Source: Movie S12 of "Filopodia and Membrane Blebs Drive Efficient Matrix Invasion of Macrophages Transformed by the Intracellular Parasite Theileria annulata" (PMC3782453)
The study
The authors embed bovine macrophages infected and transformed by the intracellular parasite Theileria annulata (line TaH12810, from Holstein cattle) in 3D matrices, and use live and fixed-cell microscopy to follow cell shape, the actin cytoskeleton and associated proteins such as ezrin.

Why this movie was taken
It shows the F-actin channel of a live cell embedded in matrigel, with no drug treatment mentioned. Red is lifeact-mCherry, which labels filamentous actin. The movie belongs to a set of the same recording: Movie S11 is the transmitted-light view and Movie S13 the ezrin-YFP channel. Here there is a single panel with only the red channel; the matrix, nucleus and parasite are not labelled. Fluorescence time-lapse, one image every 60 s for 266 min, played at 30 frames per second. The clock is printed at top left in minutes. Scale bar 10 µm.

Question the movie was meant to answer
Where in the cell is F-actin found while the cell is in the matrigel, and how do its distribution and the cell's shape and position change over time?

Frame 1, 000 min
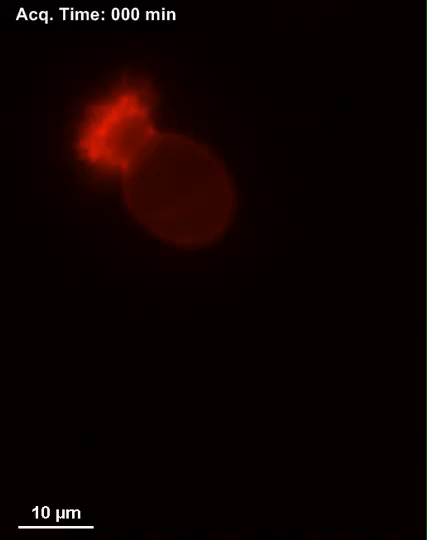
This is a single bovine macrophage that *Theileria annulata* has transformed into a proliferating, motile cell, embedded in matrigel. The parasite lives free in the host cytoplasm, but neither it, the nucleus nor the matrix is labelled here. Lifeact-mCherry reports filamentous actin, over a weaker haze of unbound or G-actin-bound probe. In other cells moving through 3D matrix, actin polymerisation pushes out filopodia and ruffles, while myosin II tension on the cortex can drive pressure-filled blebs where the membrane lacks firm cortical support; ERM proteins such as ezrin help tie membrane to cortex. The recording asks which parts of the cell hold F-actin as it changes shape and position.

At the start the cell is strongly polarised into two compartments. F-actin is concentrated in a compact part about 10 µm across, whose irregular edge bears short spikes, while the adjoining smooth, rounded lobe, about 15 µm wide, has only dim, even signal and a faint rim. The lobe is the main cell body: the transmitted-light view of the same cell shows a large nucleus with dark nucleoli filling the half next to the neck. The F-actin-rich part is therefore a tuft of protrusions set on the body. Bright points flank the neck, perhaps a contractile or matrix-imposed constriction. One frame cannot say which end leads.

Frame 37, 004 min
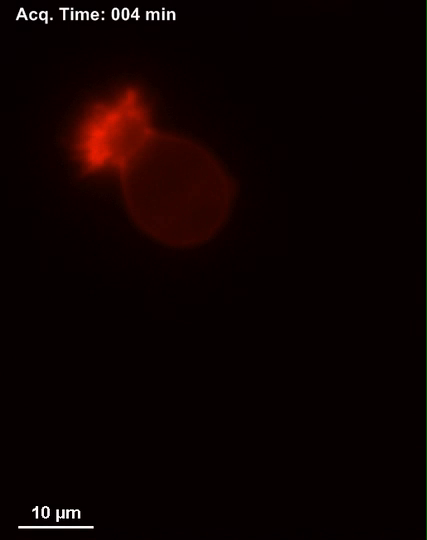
The cell is remodelling both ends without moving through the matrix. At the F-actin-rich end, spikes turn over within minutes: a thin one stands out beside the neck from about 1 to 3 min and is gone by 4 min, probably through actin polymerisation and disassembly in filopodia-like protrusions, while the dense actin behind them stays put.

The smooth cell body keeps nearly the same size, and the bright points at the neck persist. Small, dim bulges appear at changing sites on its far margin, at about 1, 3 and 4 min. The one at 4 min lies outside the faint actin rim, as expected if pressure lifts membrane off the cortex there. Distinct images come about 20 s apart, and a given bulge usually shows in only one or two of them, a lifetime typical of small blebs in other cells, though too short to resolve how each one inflates. Neither end has advanced, so the direction of travel remains open.

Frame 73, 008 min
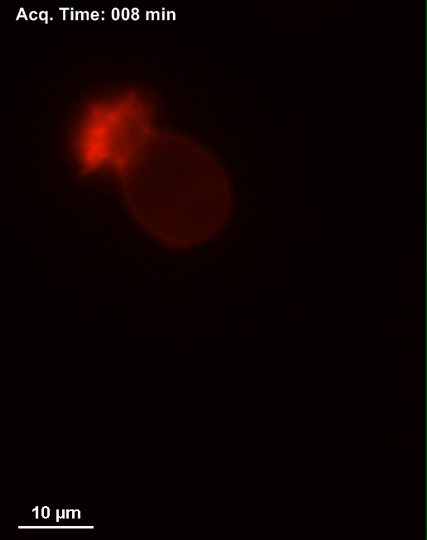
The cell is still holding its place while its far margin keeps blebbing, and no bulge gains lasting ground. The dim bulge outside the rim at 4 min has gone in the next image, about 20 s later, and the margin there lies back along the line of the old actin rim. This suggests that the membrane was withdrawn, rather than a new cortex being built at the bulge's outer edge. New small bulges then rise and disappear elsewhere along the same margin, at about 5, 6 and 7-8 min, the last leaving the far end briefly more tapered. In other cells, actin and myosin reassemble under the bare membrane of a bleb and pull it in; no clear actin build-up is resolved here.

At the opposite end, spikes keep changing length while the densest F-actin stays on the outer face, away from the neck. Actin turnover without advance suggests that this end is anchored to or probing the matrix, but adhesion is not visible here.

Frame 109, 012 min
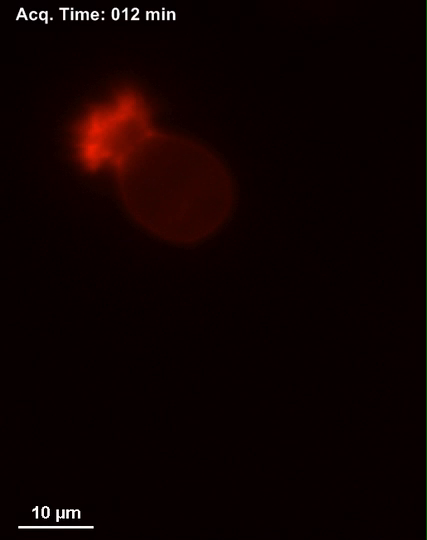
The cell stays in place while the site of bulging moves around the far margin of its body. As the taper seen at 8 min softens, a corner about 1 µm high appears on another part of the margin at 10 min and lasts roughly a minute. It is followed by a bulge at a neighbouring site at 11 min, and the margin is smooth again by 12 min. Since the body's size barely changes, this looks like contents shifting under pressure within a compliant cortex rather than growth. Local loosening of the cortex or of its membrane links could explain the wandering site, but the thin rim shows no clear actin gap or build-up. A general shortage of ezrin is unlikely, because the ezrin channel of the same recording is brightest along this margin.

In the spiky part, the pointed projection on the side beside the neck shortens after 9 min, while F-actin on the opposite side gathers into a thicker, blunt protrusion by 11–12 min. The brightest actin forms a cup around a dimmer interior facing the neck, so it is probably a folded cortex with protrusions rather than a solid actin mass. Remodelling there still produces no net advance.

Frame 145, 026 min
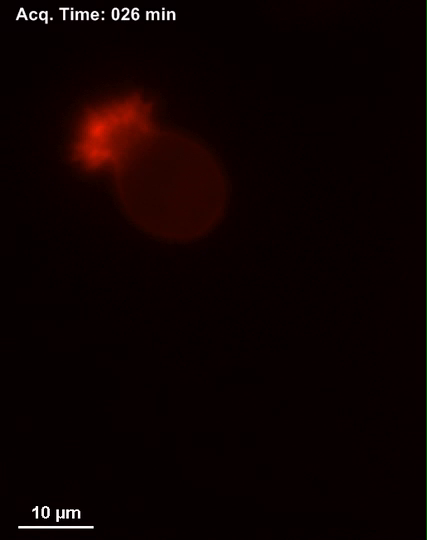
The cell keeps its two compartments and its neck, remodelling each without migrating. At about 14 min part of the far margin is pushed out into a broad, flat-ended bulge with two corners, the largest so far, which is gone in the next image about 20 s later. At 15 min a small pointed bulge rises near the same place and also vanishes at once. No F-actin accumulates in either, so this brief bulging again fits blebbing better than actin-driven extension. From 21 to 26 min, with images now 5 min apart, the body is rounder and its far margin has drawn in slightly.

Bright actin points flank the neck through 16 min and are no longer distinct by 26 min, yet the neck keeps nearly the same width, about 7 µm. Loss of the points therefore does not mean that the constriction has relaxed; the surrounding matrix could hold it, or the points may have left focus.

F-actin remains in the opposite cap, where the blunt protrusion beside the neck has been remodelled into a shorter, forked edge with fine spikes. The cap's polarity has so far survived continual turnover.

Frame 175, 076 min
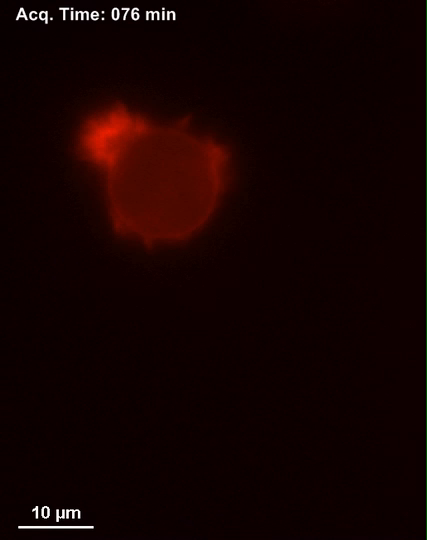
The cell ends its strict division into an actin-rich cap and a smooth body, building F-actin protrusions around the body as well. Until 51 min the body stays smooth while the cap draws in its forked edge and compacts. A small point appears on one flank at 56 min. By 66 min that flank carries F-actin-containing spikes and a thicker patch, and by 76 min spikes also stand on the opposite side. Unlike the earlier dim bulges, these hold F-actin, so polymerisation probably drives or stabilises them.

The cap is now smaller and the body rounder, its centre shifted about 2 µm toward the cap as the far margin draws in, so the cell is rounding up rather than migrating. Entry into mitosis is the likely reason: in the transmitted-light view of the same cell, the nuclear outline and dark nucleoli remain at 66 min, fade at 71 min and are gone by 76 min, as expected when the nuclear envelope breaks down. Actin regulators or monomers may be redistributing from cap to body, but the overall brightening cannot prove this because the background rises too. A focus change could reveal some spikes, though their stepwise spread favours new assembly.

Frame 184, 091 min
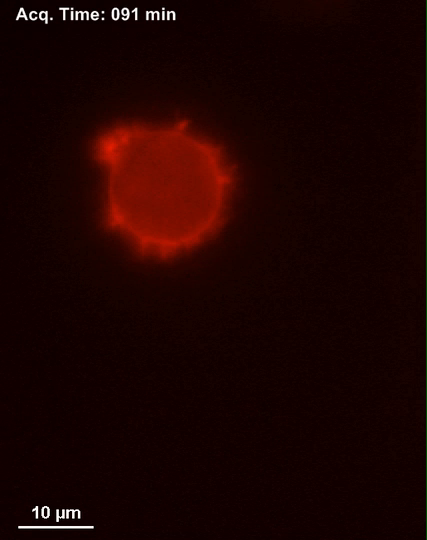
The cell is taking in its actin-rich cap and becoming a nearly spherical body with F-actin protrusions around much of its edge. The cap holds through 81 min, then shrinks to about half its former width by 91 min, while the body widens by less than 1 µm, as expected if it absorbs the cap's contents.

Over the same period, the body's isolated spikes become clusters of short, blunt F-actin projections, clearest at 86 min, and the cortical rim between them becomes more continuous. Several clusters persist for 10–15 min, unlike the wandering, actin-poor bulges seen earlier, so local actin assembly probably maintains them. Body signal rises relative to the cap, consistent with cap filaments disassembling and freeing monomers and probe. Because the background brightens too, the body's apparent gain alone cannot be read as more F-actin.

Protrusion on many sides gives no net pull, and the cell stays put. The rounding is probably mitotic: the transmitted-light view shows no nuclear outline throughout this interval. In other animal cells entering mitosis, RhoA activation through Ect2 stiffens and rounds the cortex (PMC3763371), which could explain loss of the cap together with a more continuous rim.

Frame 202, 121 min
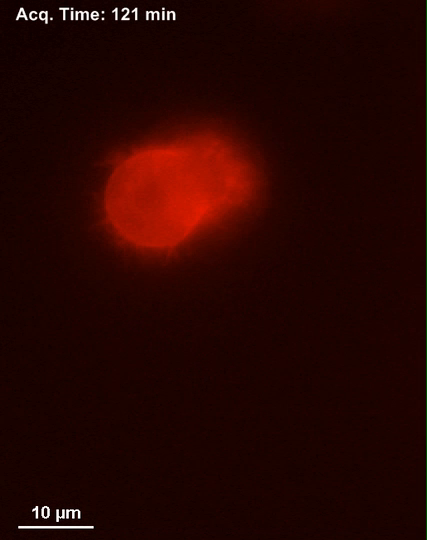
The cell rounds up fully and then begins to divide. Through 116 min it stays a sphere about 15 µm across, with a continuous F-actin cortex and short projections, while the old cap dwindles to a small cluster. Within the next 5 min it elongates to about 20 µm, and the in-focus part narrows to about 13 µm. The transmitted-light view of the same cell shows an indentation on both flanks at 121 min, so this is probably anaphase elongation with an ingressing cleavage furrow. It comes about 45-50 min after the nuclear outline disappeared. In this channel no contractile ring is resolved, probably because the second half tilts out of focus and its haze overlies the furrow.

The division axis lies roughly across the old axis from cap to body, so the old polarity does not set the direction in which the halves separate. F-actin thickened at the margin nearly opposite the old cap by 106–116 min, but that patch lies beside the line of separation and does not mark a pole or a front. Fine spikes remain around the in-focus half, whose far edge has not advanced, so the cell is elongating in place rather than migrating. The cap's actin domain, which persisted for more than an hour, has been dismantled.

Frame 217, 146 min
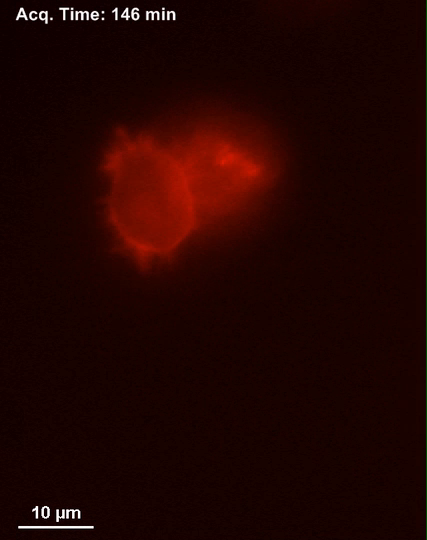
The cell completes the visible part of division, becoming two bodies. By 126 min an indentation separates them. They overlap in a bright zone, which could be summed signal from different depths or a furrow seen obliquely. By 141-146 min this zone has faded and F-actin lines the rounder body all the way around, including the side facing its partner. The rounder body, about 11 by 14 µm, would hold roughly half the volume of the earlier 15 µm sphere. In the transmitted-light view, two bodies with a border between them stand where the single sphere was, and no other cell was close enough to have arrived. Loss of the nuclear outline, rounding, elongation and a split into halves fit mitosis and cytokinesis; chromosomes, a contractile ring and abscission are not visible, so the two may still be joined by a bridge.

Both daughters rebuild protrusions. The rounder one extends a tapered spike at 126 min, largely withdrawn by 131 min, then F-actin-rich projections cluster mainly away from the interface. Its partner gathers shifting F-actin foci near its outer side from 136 min, probably new ruffles.

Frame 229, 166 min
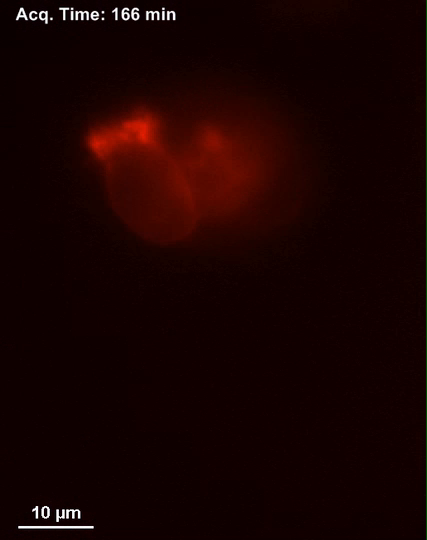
The rounder daughter restores the polarity its mother had at the start, with one F-actin-rich cap on an otherwise smooth body. At 151-156 min it is still nearly round, about 12 by 13 µm, with separate F-actin projections at several sites facing away from its partner. By 161 min those elsewhere are gone and F-actin fills two thick clumps at one end, which have merged into a ragged cap by 166 min. The body meanwhile lengthens and narrows to about 14 by 10 µm along the cap axis.

This winner-takes-all shift suggests that competing protrusions share limited actin or regulators, with myosin tension perhaps suppressing the losers. The body's signal falls to about half its former level relative to the brightest F-actin, a comparison within each image that supports real redistribution to the cap rather than a brightness change.

The cap can therefore be rebuilt after being lost, here about 40 min after the cell split. The partner's foci fade, probably partly through defocus. The smooth end shifts only about 1 µm, too little to establish migration.

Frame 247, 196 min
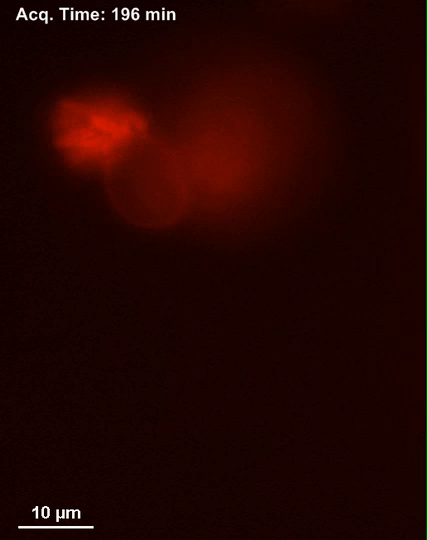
The rounder body now pushes its F-actin-rich cap forward, and its smooth end follows: this is the clearest directed movement so far, and it makes the cap the probable front. By 176 min the cap's two clumps have become lopsided, with most F-actin on the side away from the partner. It then expands that way, most clearly by 181 min and again at 191-196 min. Its outer edge gains about 5 µm, and it becomes a broad, folded structure about 12 by 9 µm.

The smooth part briefly tapers to a point at 171 min, then rounds up to roughly 10 µm across as its far margin draws in by about 2 µm. Actin polymerisation probably extends the cap, while rear cortical tension could squeeze contents into it. No F-actin build-up at the rear shows where force arises, and partial defocus of the cap means some spread may be in depth. The front outruns the rear, so this is elongation with only a small net advance.

The partner loses its foci and blurs into haze, so it has probably moved out of the focal plane.

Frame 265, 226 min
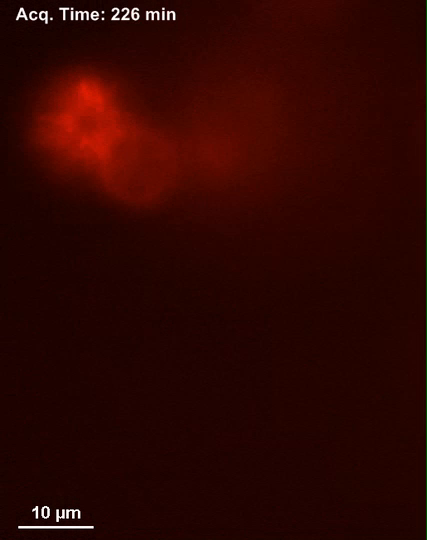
The rounder daughter now brings its smooth rear up behind the F-actin-rich cap instead of leaving it lagging. The rear margin draws in steadily by about 4 µm over 30 min while the smooth part stays roughly 10-11 µm wide, and the cap's outer edge gains about 2-3 µm. The neck between them hardly moves, so contents are probably being transferred from body to cap through a fixed constriction. This strengthens the reading of the cap as the front, with actin assembly probably extending it and cortical tension bringing up the rear. Matrix drift is not the cause: features of the matrix in the transmitted-light view shift by only about 0.1 µm over the interval. The partner also reorganises, stretching into two parts away from this cell in that view, so shifts of its haze do not measure drift.

The cap also changes form. It withdraws the projection beside the neck by 206 min, becomes rounder, and from 216 min holds F-actin around a dim centre 2-3 µm wide. Bright foci form on opposite sides by 221 min, then ragged arms radiate outward by 226 min. The dim centre may be cytoplasm entering a cap lined by actin, or a hollow between ruffles; a macropinocytic cup is possible, but no uptake is visible and defocus obscures depth.

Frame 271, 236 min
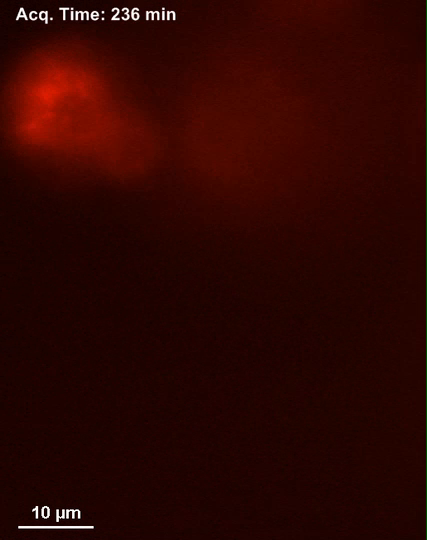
The rounder daughter moves its body forward through the neck, with F-actin focused at its front. In 10 min its rear margin and its front each advance about 5 µm, roughly three times faster at the rear than over the previous half hour. The neck stays within about 1 µm of where it was. In the transmitted-light and ezrin views of the same cell, the rear lobe shrinks from about 10 to 7 µm across while the front compartment enlarges and the neck stays sharp; it only looks blurred in this channel. The cell is therefore probably squeezing its contents through a stationary constriction, perhaps a narrow gap in the matrix or a contractile ring held in place. The partner moves the other way and a dark gap opens between them, so shared drift cannot explain the step.

By 231 min the cap has replaced its radiating arms with separate foci. By 236 min most lie in an arc along the leading margin, leaving a dimmer interior that runs into the rear. That arc probably marks new ruffles or protrusions driven by polymerisation at the front of the enlarged compartment. No F-actin build-up is visible at the rear, but the ezrin rim there is bright, so the rear has a membrane-linked cortex through which tension could act.

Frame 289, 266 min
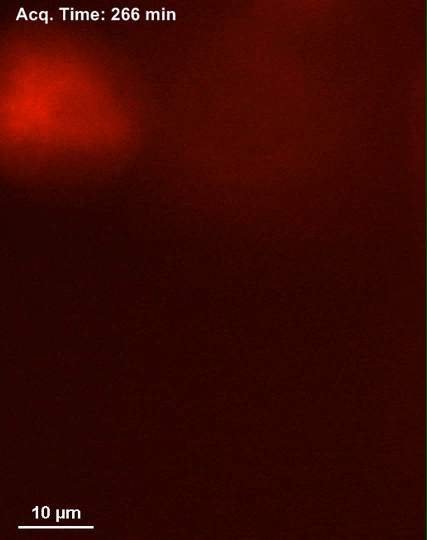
The rounder daughter finishes passing its body forward and slows, so the fast step before 236 min was a burst rather than a sustained pace. Its rear draws in by about 3 µm over 30 min, close to the earlier rate, while the front leaves the field by about 251 min and can no longer be measured. In this channel the dimmer rear becomes a short wedge merging into the front. The transmitted-light and ezrin views show why: the rear lobe shrinks from about 7 µm across to a knob of 3-4 µm, as nearly all the contents enter the front compartment. A thin fibre runs from the knob into the matrix in the transmitted-light view, so the rear is probably still tethered.

F-actin remains strongest toward the front, in a few foci at 241 min and then as a diffuse bright zone. The foci probably blur because the front is moving in depth, since its margins soften too, so their loss does not show disassembly. A single bright point near the rear at 241 min is gone by 246 min; it could be a brief cortical actin patch, but no lasting F-actin build-up appears there. Ezrin, by contrast, stays concentrated at the rear knob, so a rear cortex persists even where F-actin signal is weak.

The partner's haze becomes fainter and wider, consistent with the bodies separating in depth.

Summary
A *Theileria*-transformed macrophage keeps most of its F-actin in one ragged cap of protrusions, while the nucleus-containing body has only a thin cortical rim. From 0 to 51 min the cap turns over its spikes, but the cell does not travel; where images are 20 s apart, up to 16 min, the far margin raises small, actin-poor bulges, most lasting under a minute. From 56 to 116 min it takes in the cap, becomes a sphere about 15 µm across and spreads F-actin around its cortex, with short projections on many sides. The nuclear outline disappears at 66-76 min in the matching transmitted-light view, and at 121-126 min the cell elongates, furrows and splits into two bodies: it almost certainly divides. The in-focus daughter narrows several competing protrusions to one cap by 161-166 min and extends it from 176 min. It then passes its body forward through a neck that stays in place, fastest at 226-236 min, before it slows and leaves the field and focal plane. Actin polymerisation probably extends the cap, while rear cortical tension could squeeze the contents forward; neither force was measured.

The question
The movie answers this largely for F-actin location while the cell is in focus: it is concentrated in the cap with a faint rim elsewhere (0, 12 min), spread around the cortex with short projections during rounding (about 91-121 min), and back in one cap by 166-196 min. The cap sits at the front of the later movement, and no lasting rear F-actin accumulation appears, although the ezrin channel is brightest at the rear. Shape changes from two-part to round to two daughters to two-part again, with clear displacement only late (196-266 min), when the matrix itself barely shifts. Defocus, one plane, the lost front after 251 min and images 5 min apart after 16 min leave fast dynamics, depth and true speed unresolved. Brightness is not comparable between images because the background rises. The driving force remains unproven.

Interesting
1. The cell dismantles its actin cap to divide, and one daughter rebuilds it within about 40 min. I am confident of the division, from loss of the nuclear outline, the furrow and the two halves, though chromosomes and a contractile ring are not visible. In other *Theileria*-infected cells the parasite binds the mitotic and central spindle and is passed to both daughters (PMC2946958); labelling it here would show whether both regain a cap and migrate.

2. The daughter's neck stays within about 1-2 µm while the rear advances about 9 µm, and it lies within about 3 µm of the mother's neck. The matrix could hold a pore made or widened by the first cap, or a contractile ring could stay anchored there. My confidence is moderate that contents pass through a fixed neck, and low for the cause. Imaging the matrix and myosin II, and blocking proteolysis, would separate these.

3. The early actin-poor bulges arise opposite the cap, which would be the rear if the later cap-first direction also applied then. In the ezrin channel this margin is the richest in ezrin, and the bulges lie outside its bright rim, as expected for blebs that detach locally from a strong cortex. They may release pressure rather than drive movement. My confidence is moderate. Imaging every second with membrane and myosin II markers, with and without myosin inhibition, would test it.

